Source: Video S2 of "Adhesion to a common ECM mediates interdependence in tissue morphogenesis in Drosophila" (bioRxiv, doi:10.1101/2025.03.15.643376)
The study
The authors image living Drosophila embryos during dorsal closure, when the two lateral epidermal sheets move towards the dorsal midline, and ask how the epidermis and the tracheal (respiratory) system relate to each other mechanically.

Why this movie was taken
It belongs to the comparison of control embryos with embryos overexpressing Dad in the trachea (btl-gal4). Dad inhibits Dpp signalling and was reported earlier to prevent dorsal branches from forming. Cyan is Talin::YPet (endogenously tagged Talin), used to follow the epidermal leading edge; red is CD4::mIFP driven by btl-gal4, marking the tracheal system. Frames are maximum projections of confocal stacks, resliced along the curved embryo surface. The text cites this video for both genotypes; they may be shown one after the other, with the clock restarting, but no genotype label is visible in the two frames available, so this is unsure. The printed clock reads 0.0 min in the first frame and 84.0 min in the last; frame interval not stated. Scale bar 20 µm.

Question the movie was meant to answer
How do the epidermis and the tracheal system move over time, and does tracheal Dad overexpression change this?

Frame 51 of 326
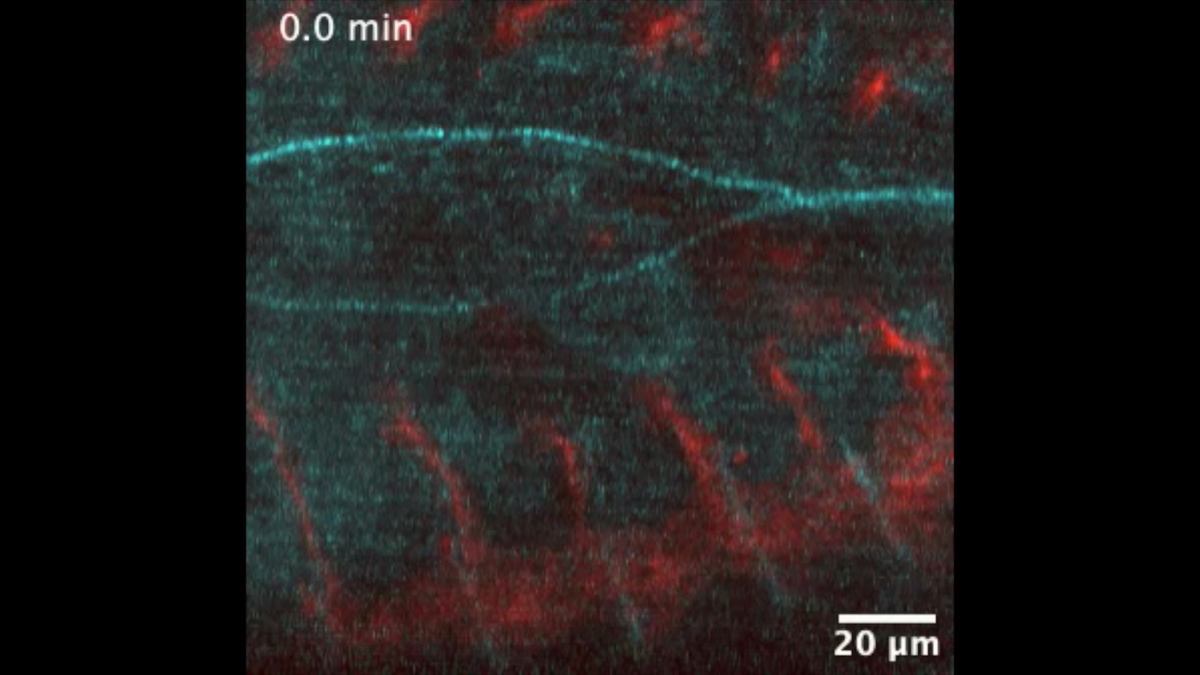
The epidermis is midway through dorsal closure, with its two lateral sheets converging over the amnioserosa, the thin tissue filling the eye-shaped opening. Talin, which links integrins to actin, outlines both leading edges. They have already met at one canthus and continue as a single seam, while the open part is still about 35 µm wide. From other work, amnioserosa contraction pulls the epidermis dorsally and zippering joins the edges, while the leading-edge actin cable seems dispensable for closure dynamics [PMC9148979].

Beneath the epidermis, the btl-gal4 membrane marker shows the tracheal system. On the nearer flank, a row of segmentally repeated dorsal branches rises from a diffuse band that is probably the dorsal trunk; the opposite flank shows only short pieces. Normally, Dpp from the dorsal side specifies these branches [PMC7056964], and FGF (Branchless) guides their tip cells toward the midline.

The branch tips lie roughly 20–30 µm behind the leading edge, and those beside the seam sit more dorsally, so their row roughly follows the edge. That fits mechanical coupling, but also independent migration on a similar schedule. Dad, by blocking Dpp signalling in the trachea, should remove the branches and help test which. The opening title names this embryo as the control, so these branches set the normal pattern.

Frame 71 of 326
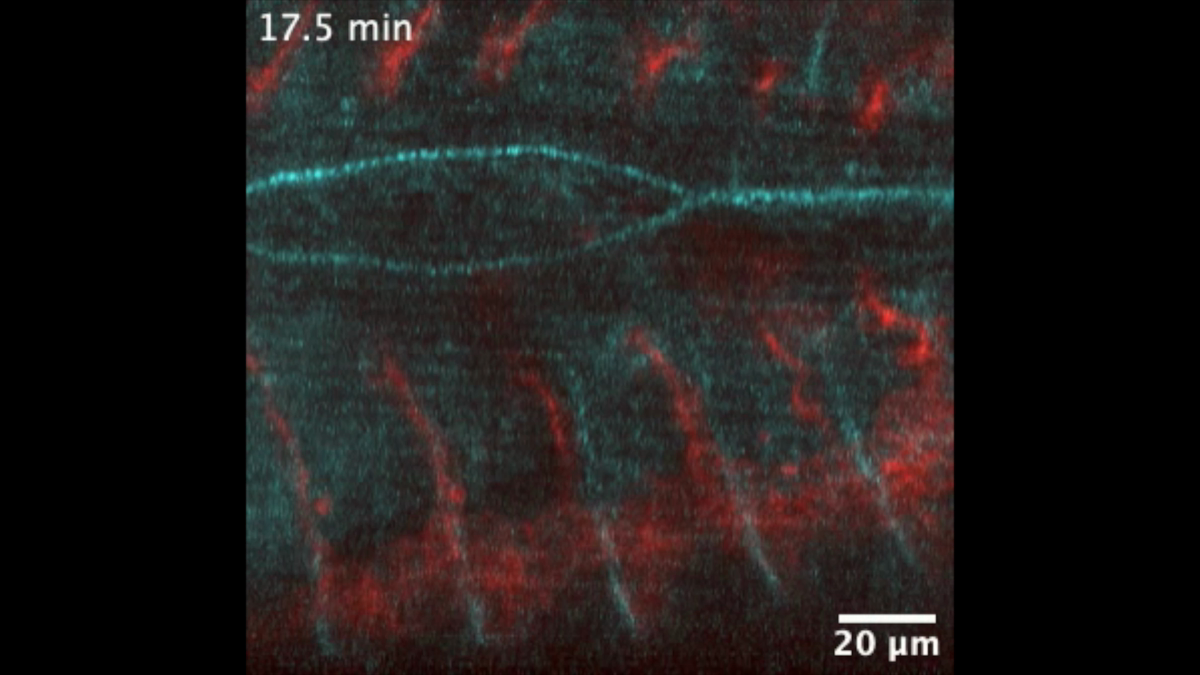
Closure advanced on two fronts. The visible canthus zippered about 20 µm along the midline, mostly in the first 7.5 min, then slowed while the Talin-marked edges kept converging. The opening narrowed from about 35 to 25 µm at its widest, and from about 29 to 13 µm at the far end of the view, where the second canthus is probably approaching. The seam stays in place while both flanks advance, so this is convergence, not embryo drift.

The tracheal branches travelled with the epidermis. Most tips beside the opening moved 8–10 µm dorsally, keeping roughly 20 µm behind the edge, and tracheal pieces on the opposite flank also approached the midline. The probable dorsal trunk shifted dorsally too, which tip-cell crawling alone would not readily explain. This favours mechanical coupling, though not who pulls whom.

Talin stripes near the branches sharpened, perhaps integrin adhesions at segment borders or muscle attachments, or tissue entering the projection.

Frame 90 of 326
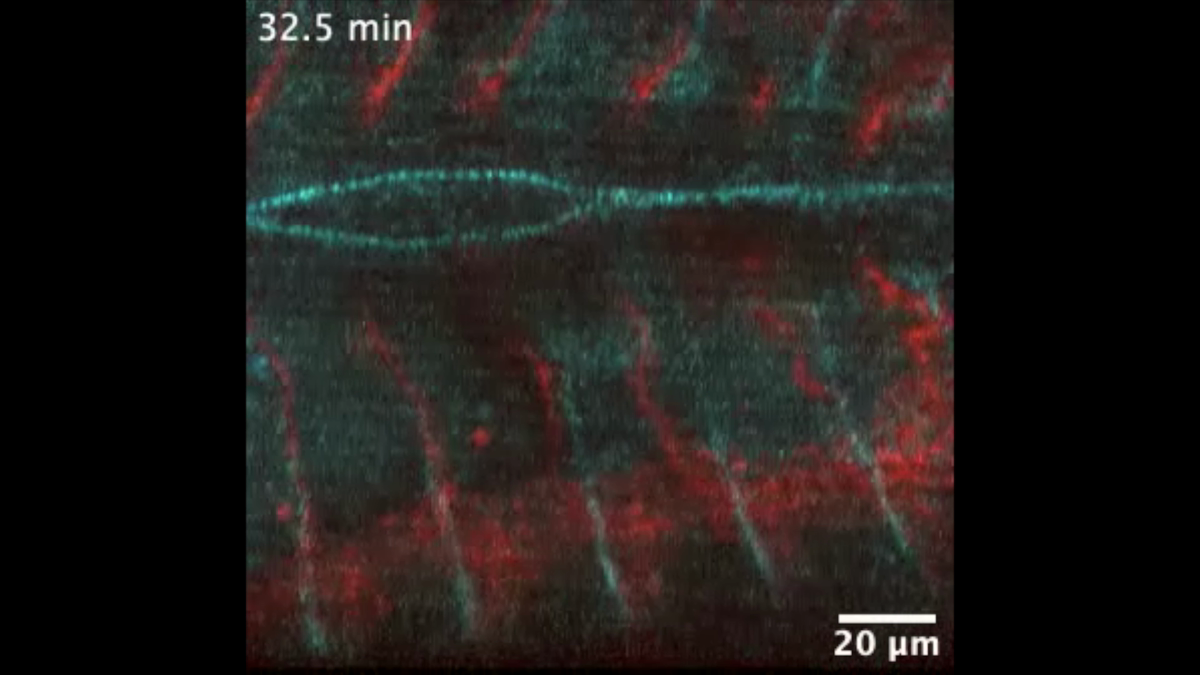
The opening is now sealing from both ends. After advancing only about 4 µm over the first 5 min, the canthus zippered roughly 15 µm in the next 10. The edges just ahead of it had narrowed into a slim taper that then closed, probably once opposing filopodia came within reach, though filopodia are not resolved here. The edges also met at the far end, confirming a second canthus, and both flanks advanced about 5 µm, narrowing the widest part from 25 to 15 µm. Talin forms regular beads along the edges, probably adhesion sites spaced by cell, and the newest seam still looks partly double, suggesting junctions there are maturing.

The whole tracheal system moved with the epidermis. Beside the opening, dorsal branch tips rose about 6–8 µm and the probable dorsal trunk about 5–6 µm, close to the edge's own advance. Beside the older seam, tips still moved about 3–5 µm and the trunk about 2–3 µm, although the edges there had already met. Since trunk and tips move together, crawling tip cells alone are a poor explanation; the epidermis behind the seam may keep shifting dorsally, carrying the trachea along, with the tips adding a little motion of their own.

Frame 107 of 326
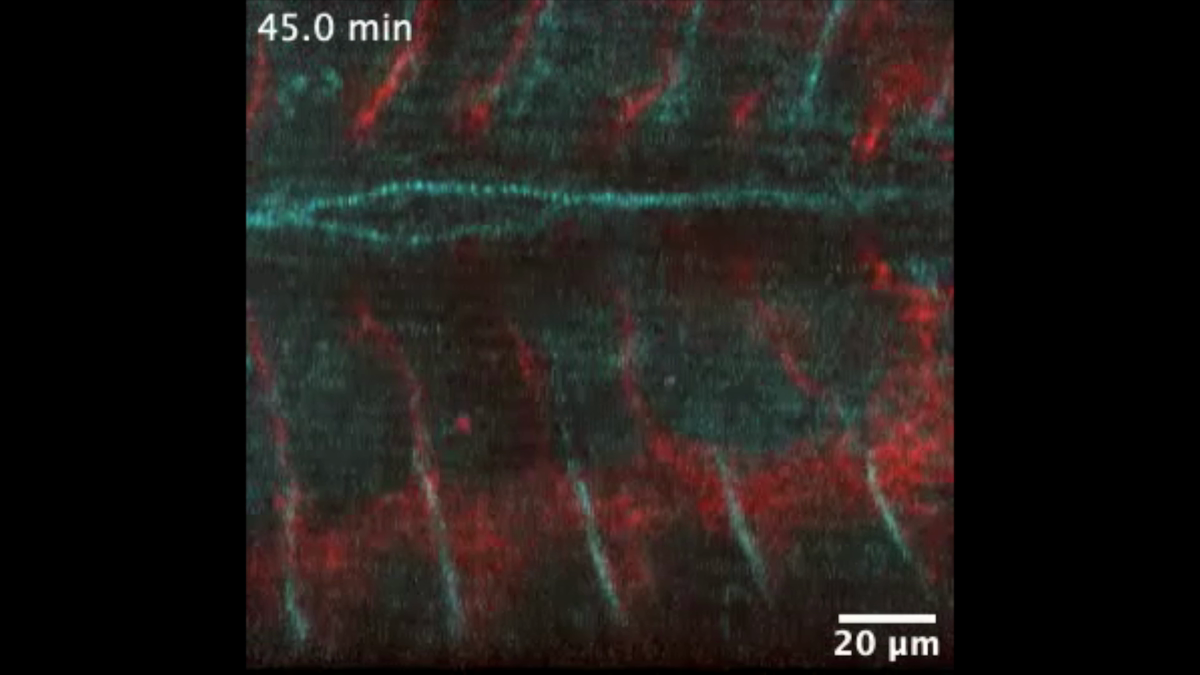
The epidermis is now closing mainly by zippering. The far canthus advanced roughly 10 µm, mostly between 35 and 40 min, leaving a broad, double Talin seam that probably marks edges not yet fully matched and matured. The original canthus gained about 6–8 µm, some of which is axial tissue drift, since segmental stripes and branches shift the same way. The opening shortened from about 68 to 50 µm but narrowed only from about 15 to 11 µm, so zippering at the canthi now outpaces convergence of the free edges.

The tracheal system kept moving toward the midline as a unit. On the nearer flank, branch tips rose about 2–3 µm and the probable dorsal trunk about 2–3 µm beside the opening and nearly 2 µm beside the seam, while the adjacent edge advanced only 1–1.5 µm. On the opposite flank, tips moved slightly more than the edge's 2 µm. Because the trunk gained on the nearer edge along with the tips, shortening of the epidermis behind the edge explains the gain more simply than tip crawling, which could still contribute. The flared end of one branch fits a protrusive tip cell, though filopodia are not resolved.

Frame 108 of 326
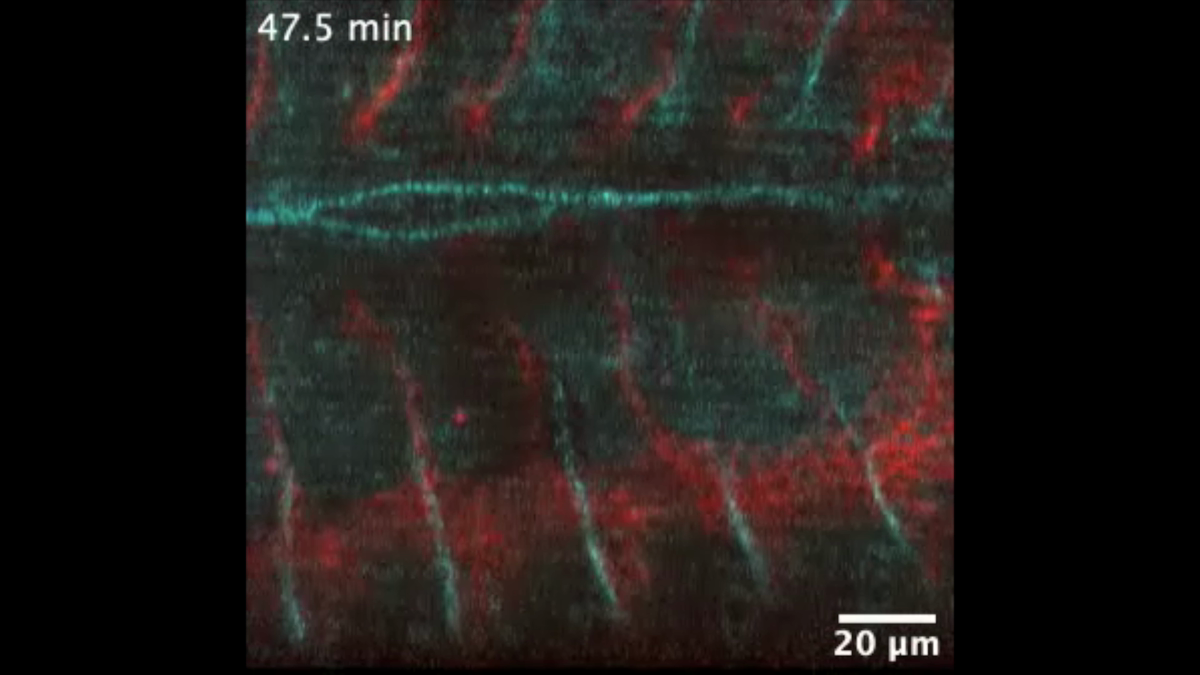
Closure continues at a modest pace over these 2.5 minutes. The Talin-marked opening narrowed by about 1 µm, from roughly 11 to 10 µm, and its clearly open part shortened by about 4 µm, each canthus gaining about 2 µm. That is less than in the burst of zippering before 40 min but similar to the intervals since. Zippering therefore varies in rate without stopping, perhaps as opposing edge cells find and join their partners.

The tracheal branches still shifted slightly. On the nearer flank, some tips moved dorsally by about 1–2 µm, including one beside the closed seam, while others, like most on the opposite flank, stayed nearly still. The probable dorsal trunk rose by less than 1 µm. One branch beside the opening also moved 1–2 µm along the body axis, a shift that not every neighbour shared. This fits a compliant link to the epidermis, with some branch-specific motion, perhaps from tip-cell crawling or slack in the stalk, but a single interval cannot separate these.

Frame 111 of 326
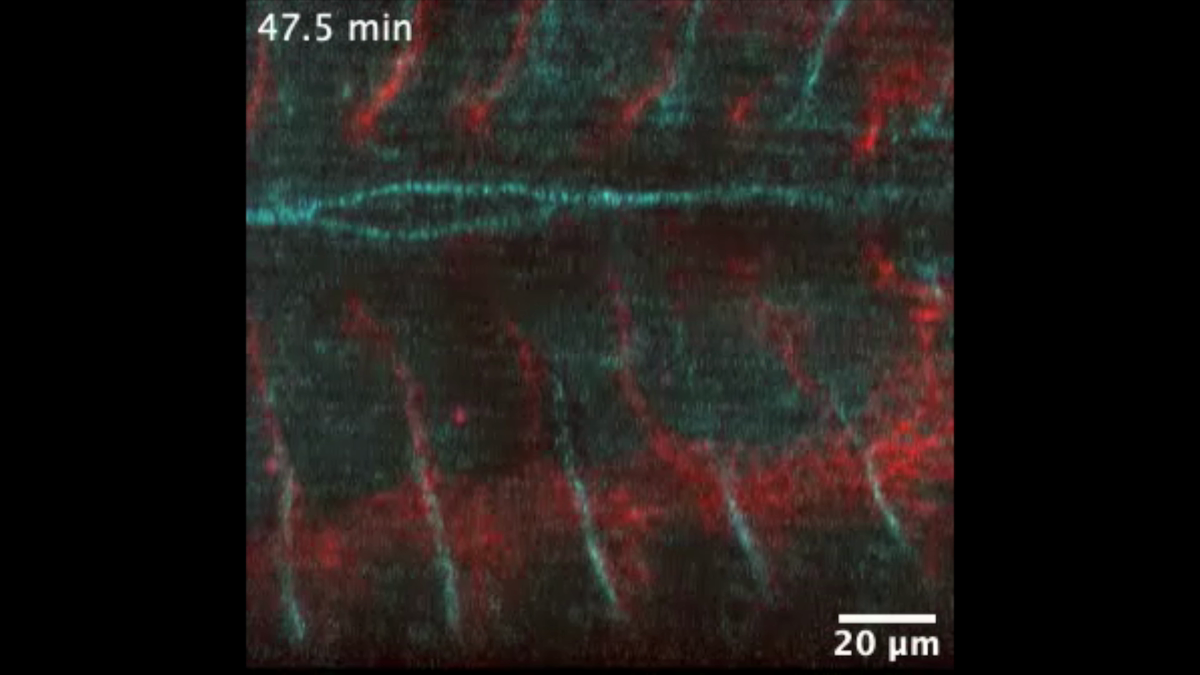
The system has not advanced: the clock still reads 47.5 min, so this is the same moment of closure, and the slight differences in branch sharpness are not cell movement. It therefore adds nothing about the pace of zippering.

At this moment the two epidermal edges still enclose an opening about 45 µm long and 10 µm wide, held between two closed canthi. The dorsal branch tips beside it lie roughly 13–20 µm behind their own leading edge on both flanks, so the two sides of the tracheal system are similarly placed relative to the epidermis. That symmetry is compatible with mechanical coupling, but also with matched guidance on each side. The next time points should help, by showing whether branches and edges go on advancing by similar amounts.

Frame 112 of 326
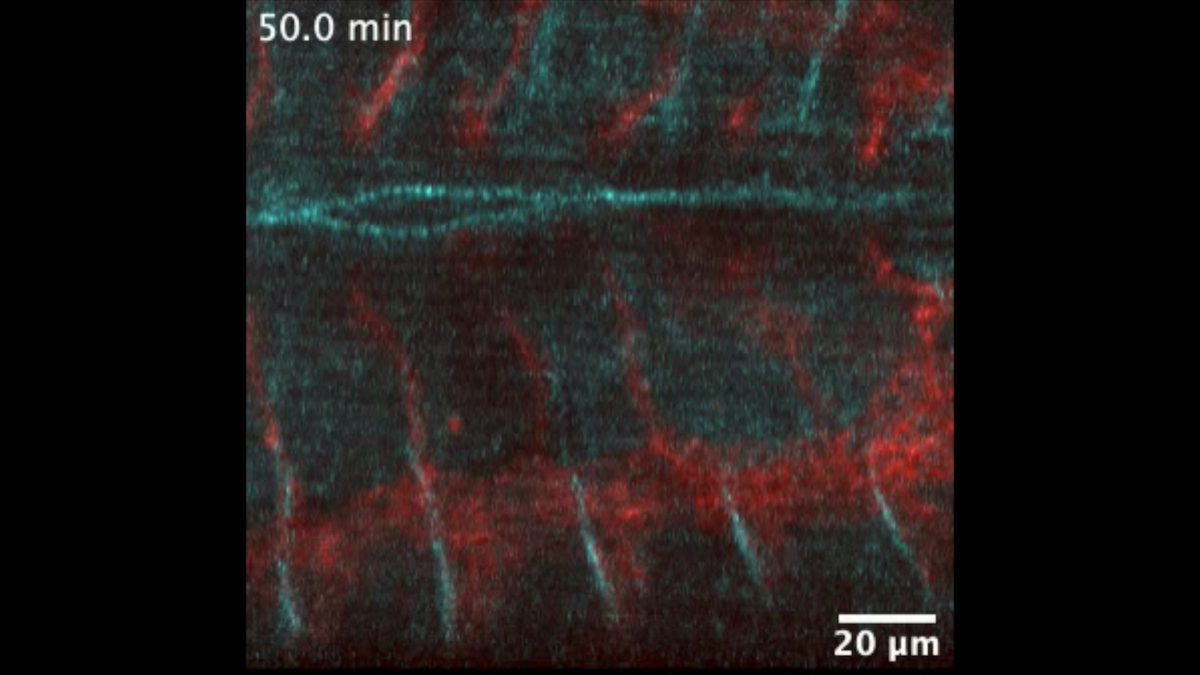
Closure goes on by modest zippering and convergence together. Each canthus gained about 1–2 µm, and the opening tapered further toward the original canthus, where the free edges drew from roughly 7 to 5 µm apart. At its widest the opening went from about 10 to 9 µm. Beaded Talin persists along both edges, so the integrin-linked contacts it probably marks are kept as the edges meet.

On the nearer flank, most dorsal branch tips moved about 1 µm dorsally, in step with the edge and with the probable dorsal trunk, which rose by up to 1 µm. The branch beside the closed seam is the exception: its tip gained about 2–3 µm while the seam stayed in place and the trunk beneath it rose only about 1 µm, so this branch lengthened rather than being carried along whole. Tip-cell migration is a plausible cause; faint tip signal makes the distance approximate. On the opposite flank, tips moved by about 1 µm or less to 1.5 µm. The trachea thus broadly follows the epidermis, with branch-specific extension on top.

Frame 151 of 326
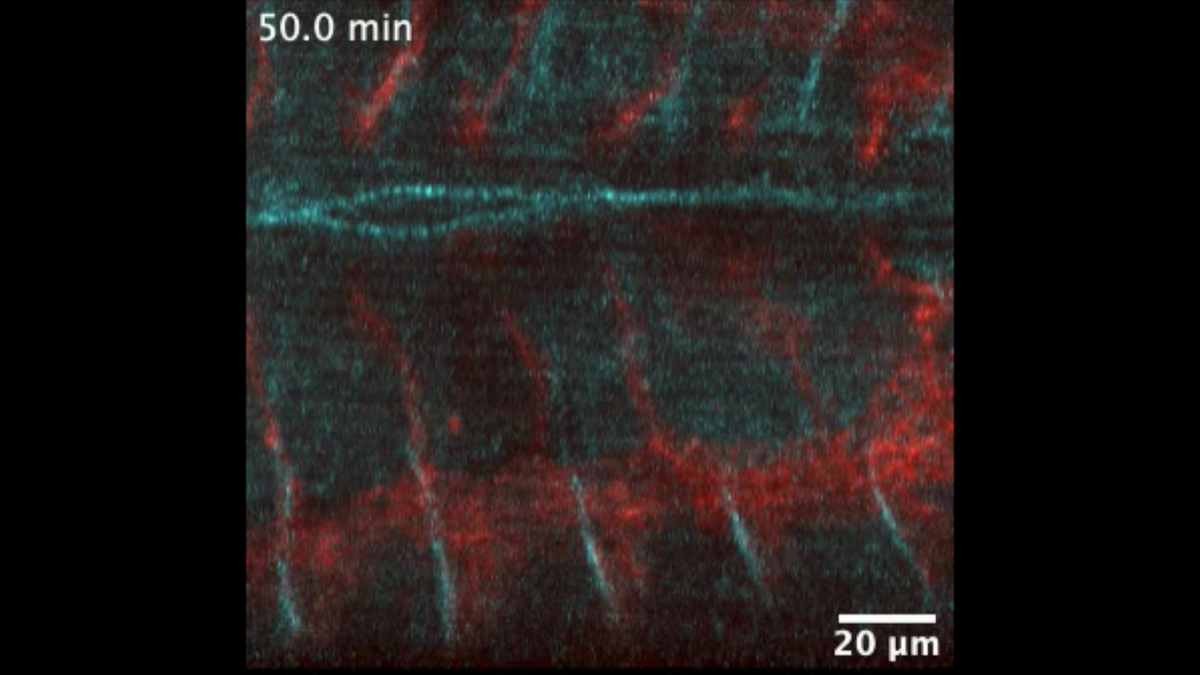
The system has not advanced: the clock still reads 50.0 min and every Talin edge and tracheal branch is unchanged, so this is a held image of one moment and not a stall in closure or branch movement. It adds no evidence about how the two tissues move together.

At this moment closure is unfinished, with an opening about 40 µm long and 8 µm wide. No dorsal branch is seen joining its partner across the midline, although the epidermal edges beside some of them have already met. Epidermal sealing therefore runs ahead of the tracheal tips.

The symmetry noted at 47.5 min is only approximate here: tips beside the opening lie about 10–12 µm behind the edge on the opposite flank, but roughly 13–19 µm on the nearer one. With faint tips, this could reflect uneven branch progress or differences in visibility.

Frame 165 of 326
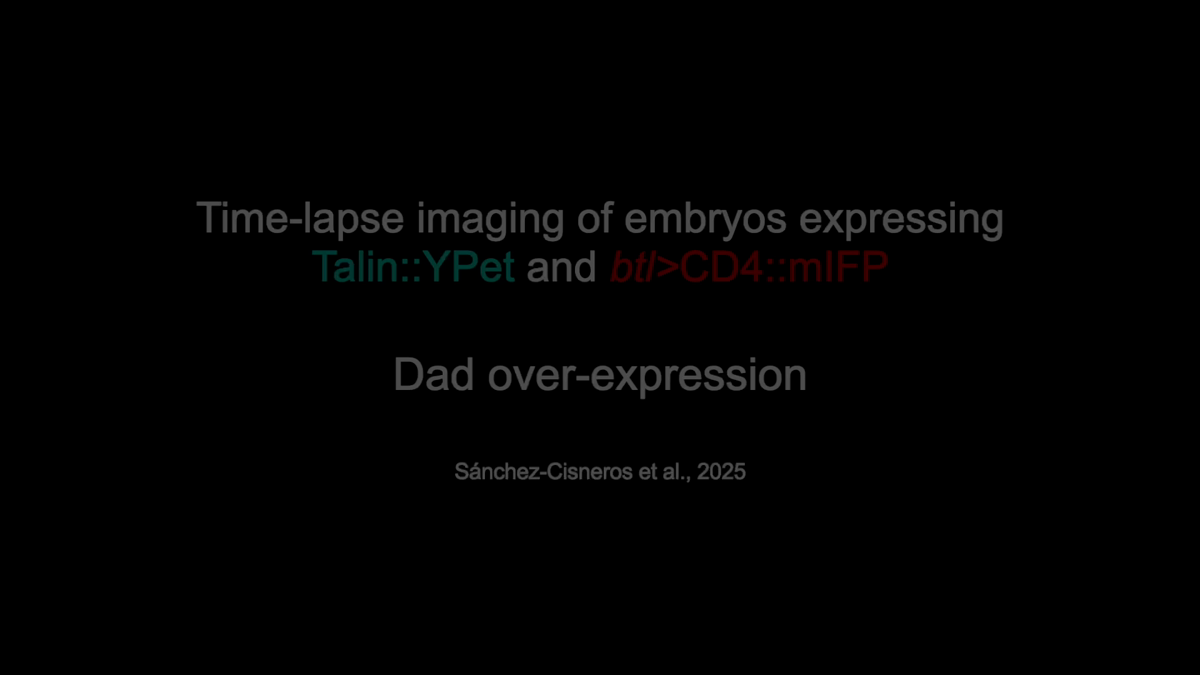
No tissue is visible here; the movie now turns to embryos overexpressing Dad, ending the control series. The control sequence stopped at 50.0 min with the epidermis still open, so it does not show whether its dorsal branches kept advancing after sealing or met at the midline.

From other work, Dad is an inhibitory Smad that blocks Dpp receptor signalling inside the cell. Dorsal branch cells are specified in response to Dpp [PMC7056964], so without that signal tracheal cells should not take on dorsal branch fate. Because btl-gal4 directs Dad to the trachea, Dpp signalling in the epidermis should be largely spared.

If the epidermis drags the trachea, the remaining trunk should still shift dorsally as closure proceeds, as the control's probable trunk did. If dorsal branches help pull or restrain the epidermis, closure should change in speed or shape. Normal closure would argue that the branches are dispensable for it.

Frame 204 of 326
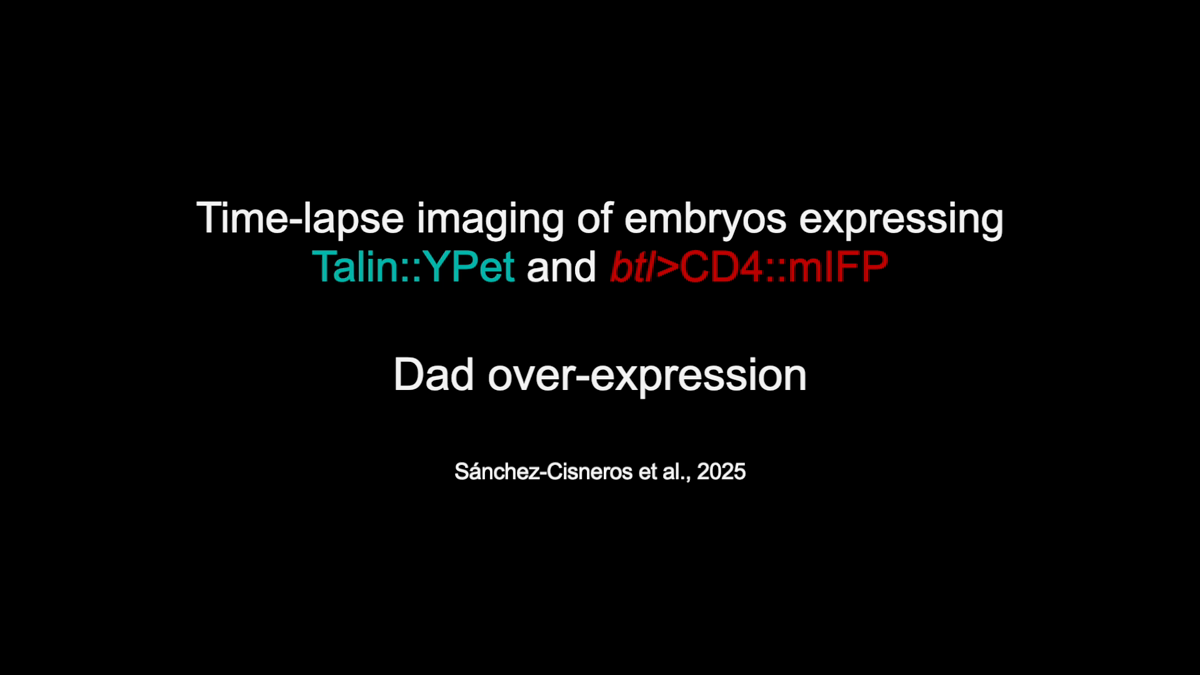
No embryo is visible over this interval, only the title for the Dad series, so there is no new evidence about closure or tracheal movement. The same two reporters are named for this genotype, so Talin should again follow the epidermal edges and the btl-driven membrane marker whatever tracheal tissue forms without Dpp signalling.

One caution for the comparison: the Dad sequence should run to 84.0 min, the last clock reading, whereas the control ended at 50.0 min. A longer recording does not by itself mean slower closure, because the two embryos may start at different stages. They are better matched by the width of the amnioserosa opening than by the clock. The control took about 50 min to go from its starting width to an opening roughly 8 µm wide.

